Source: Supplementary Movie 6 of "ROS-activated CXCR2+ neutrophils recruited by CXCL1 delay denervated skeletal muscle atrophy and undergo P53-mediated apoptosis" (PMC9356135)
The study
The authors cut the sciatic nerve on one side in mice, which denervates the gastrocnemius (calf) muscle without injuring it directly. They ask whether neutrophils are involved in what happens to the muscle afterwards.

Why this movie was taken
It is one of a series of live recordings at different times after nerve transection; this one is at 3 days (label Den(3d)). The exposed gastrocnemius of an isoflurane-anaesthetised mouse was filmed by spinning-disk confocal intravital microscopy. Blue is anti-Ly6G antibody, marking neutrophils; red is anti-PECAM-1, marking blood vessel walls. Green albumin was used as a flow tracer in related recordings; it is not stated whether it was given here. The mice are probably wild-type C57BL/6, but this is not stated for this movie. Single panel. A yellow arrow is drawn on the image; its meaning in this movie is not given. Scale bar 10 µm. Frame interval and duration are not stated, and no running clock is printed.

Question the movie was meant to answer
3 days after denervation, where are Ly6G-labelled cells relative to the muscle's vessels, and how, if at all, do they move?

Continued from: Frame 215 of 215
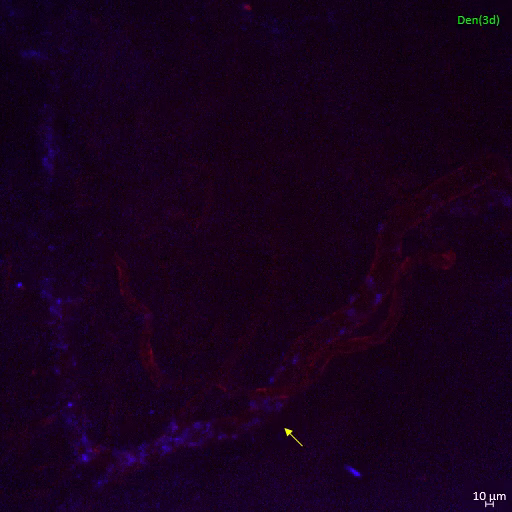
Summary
The vessel bed of the denervated calf muscle holds neutrophils along selected segments rather than letting all of them pass with the blood. At frame 1, Ly6G-labelled cells are already clumped along the PECAM-1-outlined trunk's continuation, past the arrow, and along a poorly outlined side band, with few on the wide trunk. The clumps persist to frame 215 with changing outlines. On the wide trunk, distinct spots roughly double, from about 6 before frame 60 to 10–16 from about frame 85, then level off. One capture there, first seen around frames 114–120, remains to the end, while others appear and vanish, notably around frames 66–71, 168–174 and 187–192. The cell near the fork fades steadily after frame 138 and is barely detectable at frame 215; another, outside the side band, holds from frame 30 to about 107 and is then gone.

In other inflamed venules, selectins slow neutrophils, LFA-1 holds them, and Mac-1 on ICAM-1 lets them crawl (PMC3603207); firm and brief lodging here would fit that. The 215 frames contain only about 36 distinct images, one every six frames, at an unknown interval, so cell paths between images are hidden. The vessel walls and a fixed bright signal stay constant throughout, so drift or refocusing of the whole field does not explain the turnover, though single cells may move in depth.

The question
The movie answers the question partly. Most Ly6G-labelled cells follow vessels: frames 1, 102, 150, 180 and 215 show them within or along the trunk, clustered near the arrow and crowded on its continuation. The side band is probably a vessel too, since its cells curve into the bend, but PECAM-1 does not outline it well. Of about 70 spots that could be followed through at least a third of the images, roughly four in five moved less than 5 µm and none more than about 14 µm. Other spots appear, disappear or rearrange (frames 108, 168–174 and 187–192). In cytokine-stimulated muscle venules, crawling neutrophils average about 10 µm per minute (PMC4007766). A cell that crawled more than roughly 7 µm between images would look here like one loss and one arrival, so short crawling is possible, but no sustained path, rolling or wall crossing is resolved. A single plane cannot separate lumen from outer wall. Companion recordings show few neutrophils on vessels at 0–2 h, many along a trunk at 12–24 h and a few at 7 days, but these are other fields, and without a sham control the movie cannot attribute retention to denervation.

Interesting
1. The narrow vessel parallel to the trunk stays almost free of neutrophils. It may be an arteriole, since leukocyte adhesion is usually restricted to postcapillary and collecting venules by endothelial identity (PMC5438556), or a less activated segment. I am confident of the contrast, not of vessel type. Flow direction, smooth-muscle actin, and P-selectin, ICAM-1 and DARC/ACKR1 staining would test it.

2. Neutrophils crowd where PECAM-1 signal is weak, on the continuation and side band. Depth or poor antibody access is the simplest explanation; altered endothelial junctions are possible but speculative. Z-stacks, VE-cadherin staining and albumin leakage, compared with sham-operated muscle, would separate these.

3. The main clump sometimes surrounds darker centres (frames 150 and 192). Unlabelled platelets or monocytes could fill these gaps, or neutrophils might line a lumen; confidence is low, because local depth changes could also alter the clump. In the study's albumin recording at 3 days, another vessel is filled with tracer whose streaks change from frame to frame, so flow probably continues there. Volumetric imaging with CD41, a monocyte marker and a flow tracer would show what lies inside this clump and whether blood still passes.

